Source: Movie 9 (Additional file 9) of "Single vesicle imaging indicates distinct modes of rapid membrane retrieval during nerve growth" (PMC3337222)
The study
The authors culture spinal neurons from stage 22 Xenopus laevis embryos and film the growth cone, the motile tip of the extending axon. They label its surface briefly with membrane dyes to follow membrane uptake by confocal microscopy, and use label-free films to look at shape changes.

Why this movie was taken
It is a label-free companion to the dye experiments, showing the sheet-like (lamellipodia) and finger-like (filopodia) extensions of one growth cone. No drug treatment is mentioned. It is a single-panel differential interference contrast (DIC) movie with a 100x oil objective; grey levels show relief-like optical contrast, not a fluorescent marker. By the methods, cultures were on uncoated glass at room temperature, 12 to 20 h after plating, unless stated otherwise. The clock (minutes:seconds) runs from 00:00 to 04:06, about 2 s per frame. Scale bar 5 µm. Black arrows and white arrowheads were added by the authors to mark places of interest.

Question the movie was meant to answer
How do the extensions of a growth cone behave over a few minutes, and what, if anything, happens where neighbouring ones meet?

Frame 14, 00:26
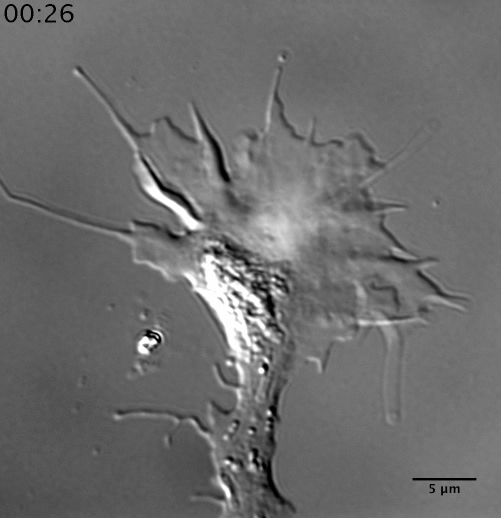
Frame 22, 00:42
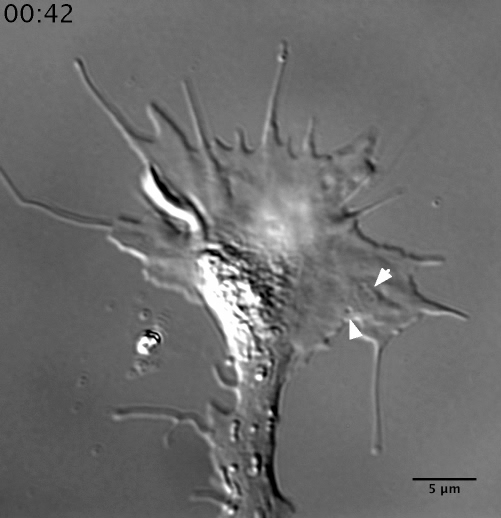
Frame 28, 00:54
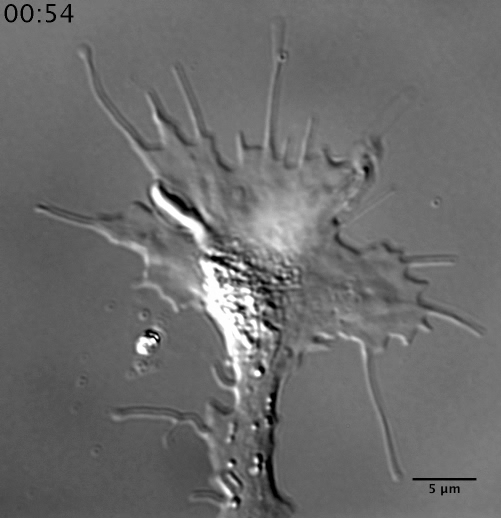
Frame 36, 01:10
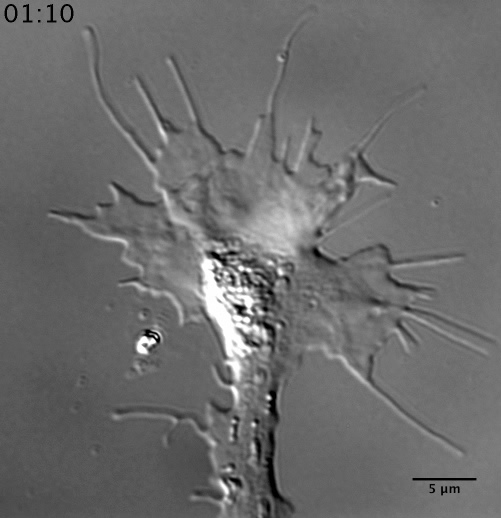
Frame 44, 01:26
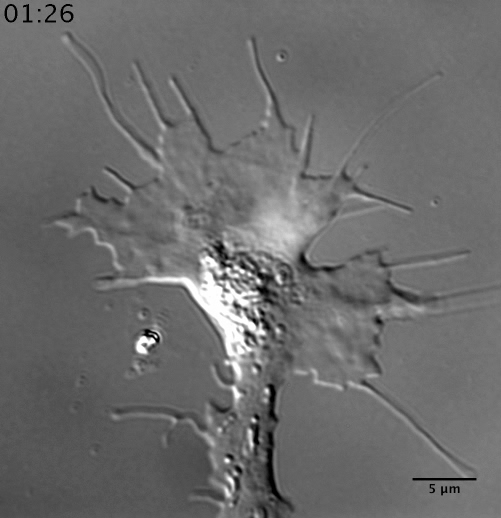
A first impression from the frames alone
An uncounted, larger closure: the wedge between front veil and second-bay lobe zips shut from its root outward. Seen: at 00:00 bare glass separates the ridge from this lobe almost down to the central domain. From about 00:34 the lobe's veil climbs along the ridge. By 01:02 it meets most of the ridge, and by 01:16 the two are one continuous-looking sheet. The notes treat the ridge only as a relaxing ruffle and count three closures, so this would be a fourth, earlier than the second-bay closure. The thick ridge lasts about a minute as a free edge, then flattens within roughly 10-15 s of the contact. Inference: it was a curled free edge under tension, and joining released it, so a flattening ridge could be a label-free sign that two sheets have joined mechanically. One sheet sliding beneath the other would look similar.

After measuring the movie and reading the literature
Two growth-cone sheets meet; a ridge later flattens
In a crawling nerve tip, one gap between two thin sheets closes from its base outward and the thick ridge beside it then flattens, but the part of the ridge touched first does not flatten first, and this film cannot show whether the sheets joined or merely overlapped.

What cannot be settled comes first: this label-free film cannot separate joining from overlap, cannot measure tension, and contains no thick, two-sided ridge that flattens completely without a neighbour. The cause of the flattening is therefore untested.

What is seen is one event in one growth cone. Two lobes of the margin, the front veil with a thick lateral ridge and a left lobe bearing a long filopodium, begin separated by bare glass almost to the root. The wedge closes from root to tip, about 3 µm in about 28 s, and the lobe reaches the base of the ridge's filopodium at about 0:58-1:00. The ridge collapses over about 1:00-1:12. A seam remnant lasts until about 1:22-1:26, after which the sheet looks continuous. Small vacuole-like bodies appear by eye inside the seam as the ridge collapses. The first reader's observation stands, except that the 10-15 s delay fits only the outer end or the completed closure.

Does joining release the ridge? If each stretch were released by its own contact, the first touched should flatten first. At seven positions the lag runs from 46 to 10 s; bright-edge collapse runs opposite to contact order, whole relief leans that way, and the dark flank leans weakly the other way. The outermost ridge is lost before it is touched. This speaks against local release, but not against a release once closure is complete, which fits the timing.

Comparisons are mixed. A lower-left ridge in this movie flattens with no neighbour, but it is thinner and one-sided. In Movie 3, apparently the same cell, a ridge facing glass loses its dark flank but keeps a bright edge. A dye-labelled ridge in Movie 2 breaks into puncta. A second notch in the main movie fades after closure at one level and before it at another. None of the five other movies shows the same closure-then-flattening sequence.

The ordinary account, which I favour at about 60%, is the ridge cycle the authors describe, recurring every one to two minutes with vesicle formation (Figures 2 and 3), coinciding with the kind of lamellipodial contact this movie was published to show (Figure 6, a check, which crops other places). The new part is small: one unmarked example with timing. Ridge flattening should not be used as a sign of joining on this evidence.

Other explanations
1. Closure or joining, once complete, releases the ridge (about 25%). For: timing after frames 30-31, continuous-looking sheet later, partial support from the top notch. Against: position order and early loss of the outer tip; no tension measured. The narrower version, that each stretch is released by its own contact, is about 5%.
2. The front veil re-spreads by itself, flattening its ridge, with the lobe incidental (about 10%). For: this is what the lower-left ridge does. Against: the lobe edge is tracked to the ridge.
Separate question, geometry at the seam: fusion, close apposition or overlap are all open. A bright remnant to frames 42-44 and dark marks along the outer flank at frames 23-33 fit overlap; the absence of a free edge after about frame 44 fits continuity. I cannot choose.
3. Focus, drift or display artefact (under 2%): debris and neighbouring structures stay sharp and shift is small.

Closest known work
PMC3337222 (opened): the nearest known paper and the source. Same: adjacent lamellipodial sheets meet and appear to fuse, and lateral ridges form, shed vesicles and vanish. What is left as new: only this one uncropped wedge, its timing, and the measured lack of agreement between contact order and ridge collapse. PMC11507850 (ruffle review) and PMC4167701 (lamellipodial advance and retraction cycles beside filopodia): search results only, not opened. Work on membrane fusion at self-contacts in other cells (Sumida and Yamada) is recalled, was not found by checks, and is untested.

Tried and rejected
My earlier statement that similar ridges flatten equally fast without contact is withdrawn: the lower-left ridge is thinner and lacks a dark flank, and Movie 3's ridge only partly thins. A Movie 3 fixed-box count was an artefact of the ridge leaving the box, redone by column. Movie 3's upper-left ridge area fell from about 3360 to 2030 px with a lobe beside it; contact state unclear, not counted. An apex tracker leaked in some frames and was not used for timing. The glass-gap measure becomes non-zero again in several positions after contact (up to 14 px) because smooth sheet also reads as quiet; only first closure is used. Mid-sheet ridge, frames 78-112, grows inside a continuous sheet, so a thick ridge need not be a free edge, but it turns into a bundle. Lower-right ridge, frames 104-114, ambiguous. Ten or fewer literature searches gave no direct match beyond the source.

